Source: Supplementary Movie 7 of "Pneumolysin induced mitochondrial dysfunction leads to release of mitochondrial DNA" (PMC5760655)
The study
The authors expose human alveolar epithelial cells and living human lung tissue to Streptococcus pneumoniae or to its purified pore-forming toxin, pneumolysin (PLY), and use live imaging to test what the toxin does to mitochondria.

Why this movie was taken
It is the low-dose condition of a set of three (1.0 µg/ml PLY, 0.1 µg/ml PLY, unstimulated). A549 cells, a human alveolar epithelial line, receive 0.1 µg/ml PLY, which the authors call sub-lytic. Red is Rhod2-AM, a mitochondrial calcium indicator (brighter when calcium rises). Green is CellEvent Caspase-3/7 reagent, which fluoresces when caspase-3/7 is active. Grey is the transmitted-light (DIC) image of the cells. Single panel, confocal time-lapse. The printed clock runs from -60 s to 800 s; a "+ PLY" label marks frames with toxin, and time zero is presumably its addition. Scale bar 25 µm.

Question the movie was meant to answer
Do mitochondrial calcium and caspase-3/7 signals change in cells given this low toxin dose, and if so when, how much and in which cells?

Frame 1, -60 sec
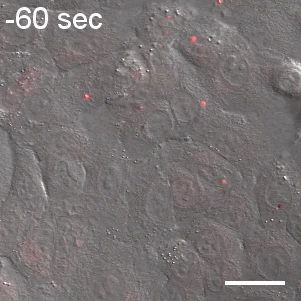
These A549 cells are resting in a nearly confluent epithelial sheet, holding mitochondrial calcium low before the toxin arrives. In general, pumps keep cytosolic calcium around ten-thousandfold below the level outside. Mitochondria, driven by their membrane potential, take calcium up through the uniporter when the cytosol rises and release it again by exchangers; modest uptake stimulates respiration, while overload can open the permeability transition pore. Pneumolysin binds membrane cholesterol and assembles into large pores, so even a sub-lytic dose could admit calcium. The experiment asks whether that load reaches mitochondria and whether caspase-3/7 follows.

The toxin label is absent, making this the baseline. Most cells lie flat and joined, with smooth nuclear outlines and visible nucleoli, and none shows obvious blebbing; one cell near the edge is rounded, perhaps dividing or loosely attached. Rhod2 is faint and uneven, clearest as grainy perinuclear patches in a few cells, which fits low mitochondrial calcium but also unequal dye loading. One cell has diffuse signal over its nucleus, so some dye probably sits outside mitochondria. The few intense dots, roughly 2 µm across, are probably dye aggregates or dye trapped in lysosomes. No caspase-3/7 signal is evident, so apoptosis is not detectably under way.

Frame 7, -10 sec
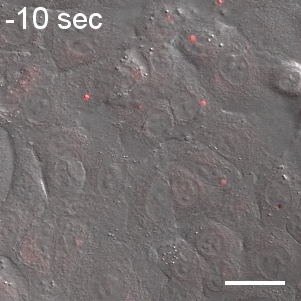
The A549 cells hold their resting calcium balance through the last minute before toxin: no cell shows a Rhod2 surge, and caspase-3/7 remains undetectable. Rhod2 averaged over the sheet stays within about 2% of its starting value, and the perinuclear patches keep their places and stay dim. This steadiness gives a firm baseline and argues that imaging itself is not provoking a calcium response on this timescale.

The cells are alive and active inside: small refractile granules, probably lipid droplets or lamellar-body-like vesicles, shift by a micron or so while cell borders and nuclei hold their shape. The intense Rhod2 dots stay in place at much the same brightness, supporting trapped or aggregated dye rather than responding mitochondria. In the cell with nuclear signal, Rhod2 remains spread over the whole nucleus, with no clear preference for its nucleoli, so that cell's brightness should not be read purely as mitochondrial calcium.

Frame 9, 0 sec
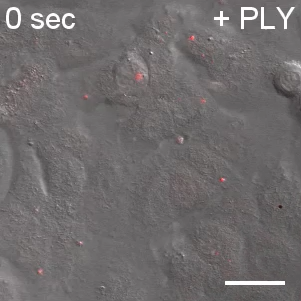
The A549 cells have just met pneumolysin, and no mitochondrial calcium or caspase-3/7 response is detectable yet. Toxin probably has begun binding cholesterol in the exposed apical membrane, but monomers must still assemble and insert before calcium can enter.

Nuclei and perinuclear Rhod2 patches fade together across the sheet, while granular texture, probably the ruffled or microvillus-bearing apical surface, comes into view. Adding the toxin probably shifted the focal plane upward, so the dimming is not evidence of mitochondrial calcium release or nuclear damage. Broad cell positions persist, and nothing indicates lysis or blebbing. The taller cells stay recognisable: the rounded one shows more internal detail, and another shows a domed, nucleus-like profile.

Several intense Rhod2 spots remain, and others now appear at this higher level, including one over that dome and one on a refractile particle near a junction. This favours surface-associated dye aggregates for at least some spots, rather than lysosomal dye. Later Rhod2 changes need judging against this altered plane.

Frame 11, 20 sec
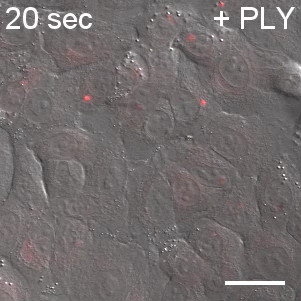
The A549 cells show no clear mitochondrial calcium surge in the first 20 seconds of toxin exposure, and still no detectable caspase-3/7 activity. Nuclei, nucleoli and perinuclear Rhod2 patches return together by 10 seconds, so refocusing explains most of the apparent gain. The slight further Rhod2 strengthening by 20 seconds, as around one nucleus near the rounded cell, comes as nuclear outlines also sharpen and cannot yet be called uptake.

At this dose, pores are probably still few, since dozens of bound monomers must meet to build each one. Pumps and membrane repair could offset a small leak, and in other cells MICU1 keeps the uniporter largely closed until cytosolic calcium rises substantially. Smooth cell borders and intact nuclei give no sign of swelling or blebbing.

Some Rhod2 spots fade at this lower plane while two brighten, so the deposits lie at different heights; the earlier surface interpretation cannot cover them all.

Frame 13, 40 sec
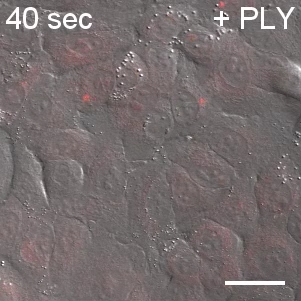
The A549 cells are now taking in calcium, beginning about 30 seconds after meeting the toxin. Two neighbouring cells near the granule-filled cell, and two cells at the opposite side of the sheet, respond first: Rhod2 around their nuclei nearly doubles by 30 seconds. The lag would suit toxin monomers assembling into conducting pores, whose calcium leak mitochondria then absorb.

By 40 seconds the rise has spread to more than half of the cells, and Rhod2 averaged over the sheet is about 60% above its level before toxin. The plane does move, since refractile granules sharpen while nucleoli blur, but refocusing on cells as dim as they were at 20 seconds would hardly raise the total this much. Some of the signal is diffuse and lies over nuclei as well as around them, so cytosolic calcium seen by stray dye, or out-of-focus mitochondria, probably contribute. The crisper granules need not be new vesicles.

The response is uneven, perhaps through differing pore numbers or dye loading. Caspase-3/7 activity remains undetectable, and cell borders hold without blebbing.

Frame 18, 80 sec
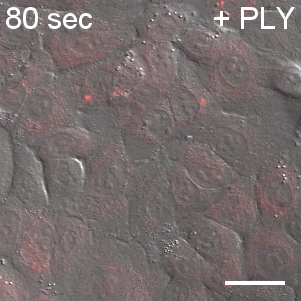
Nearly every A549 cell in the sheet has now responded: Rhod2 averaged over the sheet peaks at about twice its level before toxin at 60 to 70 seconds, and about 20 of 22 cells I could follow are at least half as bright again as at rest. This is a graded response of the whole sheet and not of a few cells, so the low dose probably puts conducting pores into most membranes. Around the nucleus of a cell near the sheet's edge, Rhod2 forms a grainy ring from 50 seconds, the pattern expected of perinuclear mitochondria. The large cell beside the granule-filled one climbs steadily, and the granule-filled cell gains clustered signal at one tip. By 80 seconds nuclei sharpen and granules fade, so the slight dip after 70 seconds is partly a plane change.

One of the earliest responders holds its crescent of perinuclear Rhod2 for about 30 seconds and begins losing it by 60 to 70 seconds, while the sheet as a whole is still brightening. Its mitochondria may be exporting calcium as pumps or membrane repair catch up, though dye redistribution is possible. Caspase-3/7 stays undetectable, and nuclei and borders remain intact, without blebbing, so calcium loading has not visibly triggered death.

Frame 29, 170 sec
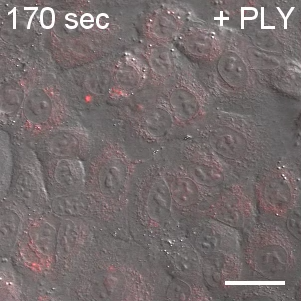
The A549 cells keep a raised calcium load across the sheet while individual cells peak at different times. The large cell beside the granule-filled one, which has been climbing since about 40 seconds, peaks at 100 seconds with roughly three times its resting Rhod2 and has lost about half of that gain by 170. A cell near the opposite edge keeps brightening, and its Rhod2 becomes coarse beside the nucleus, with a peak at 140 to 150 seconds. A cell above the granule-filled pair brightens mainly after 110 seconds. These different schedules within one field cannot come from a common focus shift. Calcium entry through a changing number of pores, set against pumping and repair, would explain them; release from the ER could also contribute.

The cells also change structurally. From about 100 seconds nucleoli stand out as thick, high-relief bodies in most nuclei, and by 170 seconds the cytoplasm around many nuclei has turned granular, partly where Rhod2 is grainy. Focus alone would not easily change nucleoli in so many cells of different height. Ion and water entry may be altering nuclear density and swelling or rounding organelles, perhaps mitochondria, but no label here identifies the granules. Caspase-3/7 activity is still undetectable, without blebbing or lysis.

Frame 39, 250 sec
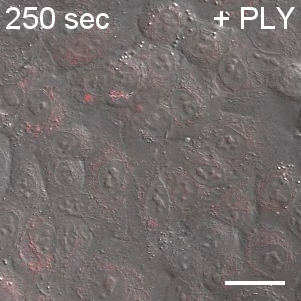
The A549 cells begin to lower their mitochondrial calcium together, while one cell takes up a second load. Of 22 cells followed, 19 still carried at least half as much Rhod2 again as at rest at 170 seconds, but only about 10 do at 250. The bright cell near the sheet's edge loses its clustered signal mainly after 200 seconds. Its mitochondria may be exporting calcium as entry slows; the isolated Rhod2 deposit also dims somewhat, so drift or bleaching probably causes part of the loss.

At the opposite edge, one cell runs against the trend. Its Rhod2 had fallen after an early peak, then brightens again as a grainy perinuclear ring to almost its first height at about 190 seconds, and fades by 250. Its nucleus stays equally sharp throughout, so this is probably a real second uptake, as if new pores opened or stores emptied after a partial recovery.

Nucleoli remain prominent and perinuclear cytoplasm stays granular in most cells, so the structural change persists as Rhod2 falls. Refractile granules line up along the granule-filled cell's border, which could reflect granule movement or slight swelling. Nuclei remain intact without blebbing, and caspase-3/7 activity is undetectable, so the cells show neither apoptotic execution nor obvious lysis.

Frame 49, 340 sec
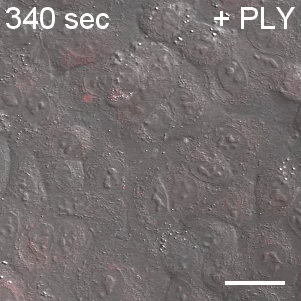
Mitochondrial calcium in the A549 cells is easing back toward rest rather than building toward overload. By 340 seconds none of the 22 cells followed still has as much as half again its resting Rhod2, and the sheet's average is about 20% above the level before toxin. The grainy ring around the nucleus of a cell on one side of the sheet weakens between about 270 and 300 seconds while its nucleus stays recognisable, and the cell that had reloaded loses most of its ring by 340. Exchangers could be emptying mitochondria as repair or pumping reduces entry. Loss of membrane potential could also release the calcium, and Rhod2 alone cannot separate these explanations.

The focal plane hardly changes: nuclear outlines and nucleoli remain sharp, so most of the decline is not defocus. The abrupt loss of the finest Rhod2 grain at 340 seconds is partly an effect of movie compression. The isolated dye deposit also dims, so bleaching may contribute.

The granular texture of the cytoplasm persists even where Rhod2 has faded, so it does not follow the calcium signal. Refractile granules leave their border row and spread over the neighbouring cell, suggesting vesicle movement. Caspase-3/7 remains undetectable, without clear blebbing or lysis.

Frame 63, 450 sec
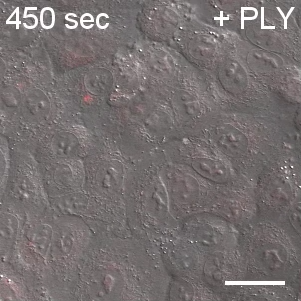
The A549 cells keep their calcium close to rest, with no new mitochondrial surge over these 110 seconds. Rhod2 averaged over the sheet falls only about 5% and stays as weak patches beside a few nuclei, while nuclei and nucleoli remain sharp throughout. This supports a real earlier decline and not just defocus, though bleaching could also contribute. A few pores may have been removed or matched by calcium pumping, but resealing itself is not visible.

The Rhod2 cluster at the tip of the granule-filled cell dims further up to about 380 seconds and then holds at a low level. It lies among refractile granules, so some of it may be dye trapped in vesicles and not mitochondrial calcium, although its earlier rise and fall alongside other cells suggests that part did report calcium. Granules keep shifting, so vesicle traffic probably continues.

The cells have not regained their earlier structure: nucleoli stay thick and prominent, and perinuclear cytoplasm stays granular. Calcium recovery and structural recovery are therefore separate. Nuclei keep smooth outlines, without shrinkage or clear blebbing, and caspase-3/7 remains undetectable. Because caspase activation often takes much longer, this does not exclude later apoptosis.

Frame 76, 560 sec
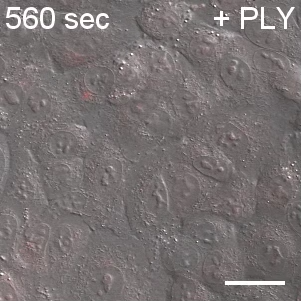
The A549 cells stay near resting mitochondrial calcium, with no new surge 560 seconds after meeting the toxin. Rhod2 averaged over the sheet drifts down by only a few percent. One patch beside a nucleus near the sheet's edge dims by roughly a quarter between 530 and 560 seconds, but the rest of that cell's perinuclear signal hardly changes, and signal this faint is close to the limit set by compression. Calcium export by exchangers is plausible for the slow drift, and a falling membrane potential or bleaching is not excluded.

Two nearby nuclei gradually look broader and sit a micron or two further over, while others hold their places. Slight osmotic swelling through pores or cell movement could do this, but so could a small local change in plane. Nucleoli remain strongly raised and several have gained further relief since 450 seconds, so the nuclear change is not reversing. In the granule-filled cell, granules again line the border and the tip's Rhod2 cluster is weaker, consistent with dye-carrying vesicles dispersing or with bleaching.

Caspase-3/7 remains undetectable, and nuclei stay unshrunken, without clear blebbing or lysis.

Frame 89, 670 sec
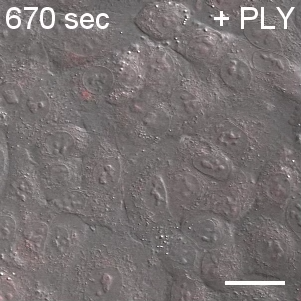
The A549 cells remain close to resting mitochondrial calcium, with no new surge between 560 and 670 seconds. Rhod2 averaged over the sheet is almost unchanged. Some of the faint patches beside nuclei weaken, and Rhod2 over nucleoli persists, so this late signal is a poor measure of calcium load. Most cells probably now match any remaining leak by pumping or pore removal.

The cell surfaces are more active than the mitochondria. At the sheet's edge a weakly Rhod2-positive, refractile flake folds and moves several microns over the neighbouring flat cell between 590 and 670 seconds. A small raised patch appears over the same flat part of the sheet by about 620 seconds, is almost gone at 640, and is back at 670, so it comes and goes. These may be membrane ruffles or shed membrane; other cells shed pore-bearing membrane as vesicles after related toxins [PMC9865450], but drifting material is possible. Several borders become more arched as granules fade, suggesting a plane change, though mild swelling could contribute.

Nucleoli stay prominent and the cytoplasm granular. Nuclei do not shrink, and caspase-3/7 remains undetectable, without clear apoptotic blebbing or lysis.

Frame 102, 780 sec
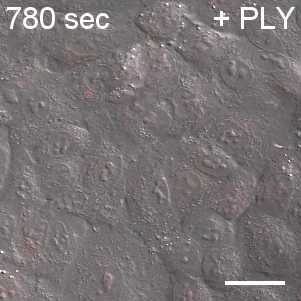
The A549 cells are still containing the low toxin dose: no mitochondrial calcium surge appears between 670 and 780 seconds, and caspase-3/7 activity remains undetectable. Faint Rhod2 persists beside one nucleus in the flat part of the sheet with little net gain. Signal this weak does not show whether those mitochondria are still threads or have become rounded; the cytoplasm around the nuclei looks granular in transmitted light, which leaves room for either.

Surface activity continues. The weakly Rhod2-positive flake near the sheet's edge shifts several microns over the neighbouring flat cell by about 720 seconds, forms a bright, refractile sliver by 740, fades at 750 and is bright again at 780. This is probably a folding ruffle or dye-carrying membrane fragment, since a calcium rise alone would not explain its movement and refractility. The raised patch almost disappears at 720 and returns by 740, so it is moving in and out of the plane or folding.

Refractile granules spread along a cell junction, consistent with vesicle traffic. Nucleoli remain prominent, and nuclei do not shrink, without clear apoptotic blebbing or lysis.

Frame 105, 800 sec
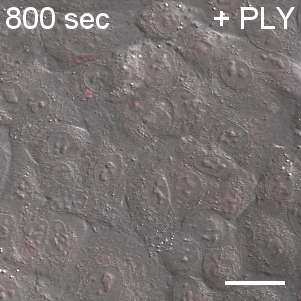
The A549 cells end the recording without detectable caspase-3/7 activity, and no cell shows a new mitochondrial calcium surge in the last 20 seconds. Perinuclear Rhod2 stays faint. The weakly Rhod2-positive raised patch over the flat cell near the sheet's edge, about 4 µm across, shows again at 790 seconds a few microns from its last place and is fainter at 800. It could be a ruffle or drifting membrane; its coming and going argues against a stable bleb.

Over the whole exposure, nearly all the cells took up calcium, starting at 30 to 40 seconds and together reaching about twice the resting Rhod2 at 60 to 70. Single cells peaked anywhere from under a minute to about three minutes, one of them twice, and all had largely recovered by about 340. That pattern suits few pores per cell, spread across the whole sheet and offset by pumping or repair, though neither is seen directly. Recovery is incomplete in structure: nucleoli stay thick and prominent and the cytoplasm granular from about two minutes to the end. Unshrunken nuclei and intact borders support survival to 800 seconds, but do not exclude later apoptosis or partial loss of mitochondrial potential.

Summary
Pneumolysin binds membrane cholesterol and assembles into pores that let calcium in. Mitochondria can absorb that calcium, while pumps, exchangers and membrane repair oppose it. Before toxin (-60 to 0 s), these A549 cells keep Rhod2 low and steady. At 30 s four or so cells brighten, by 40 s more than half, and at 60-70 s Rhod2 averaged over the sheet peaks at about twice its starting level, with about 20 of 22 followed cells at least half as bright again as at rest. Cells then peak on their own schedules: one at 100 s, others at 140-150 s, and one a second time at 190 s. The signal falls mainly between 170 and 340 s and stays low to 800 s. From about 100 s nucleoli become thick and prominent and the cytoplasm turns granular; neither reverses. Caspase-3/7 activity stays undetectable, with no shrunken nuclei, obvious lysis or clear blebbing.

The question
Yes for calcium, no for caspase. Mitochondrial calcium probably rises in nearly all cells, beginning 30-40 s after toxin, and is largely recovered by 340 s. In the unstimulated companion movie the same measure stays flat, drifting slowly down, so imaging alone does not cause the rise; that movie has no fluid addition, so a mechanical effect of adding the toxin is not fully controlled. Dose supports the toxin: at 1.0 µg/ml Rhod2 rises about six-fold within 20 s. There the caspase-3/7 reagent lights nuclei from about 40-70 s, so the reagent can be seen under these conditions, and its absence here is informative to 800 s. That is too short to exclude later apoptosis. Focus shifts, uneven loading, some diffuse signal and compression make the amplitude approximate.

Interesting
1. Nucleoli gain contrast from about 100 s in most nuclei, roughly 1.3 to 1.7-fold by 170 s, and keep it after Rhod2 has fallen. Nuclei in the unstimulated movie do not change, and the high-dose movie shows the change sooner, so focus is an unlikely cause. I am fairly sure of the change, unsure of its cause: ion entry or water shifts may alter chromatin or nucleolar density. Z-stacks with live DNA and nucleolar markers, with and without external calcium or potassium, would test it.

2. Rhod2 recovers within minutes. In the companion low-dose movie of the potential dye TMRE, signal has dropped about 12% by 340 s and 24% by 800 s, against 7% over the recording without toxin. Mitochondria therefore probably keep most of their potential, and export after repair is likelier than collapse to explain most of the decline. These are different cells, so the link is moderate. Imaging TMRM with a genetically encoded mitochondrial calcium sensor in the same cells, with and without cyclosporin A, would settle it.

3. Cells differ in timing, and one loads twice. Pores may appear and be removed repeatedly; in glia, pneumolysin can make transient pores, after which calcium can be restored [PMC11209487]. Confidence is low. Fluorescent pneumolysin with a cytosolic calcium sensor and a membrane-repair marker would show whether each rise follows new pores. The same experiment could tell whether the flake and patch moving over the flat cells near the sheet's edge are shed, pore-bearing membrane.

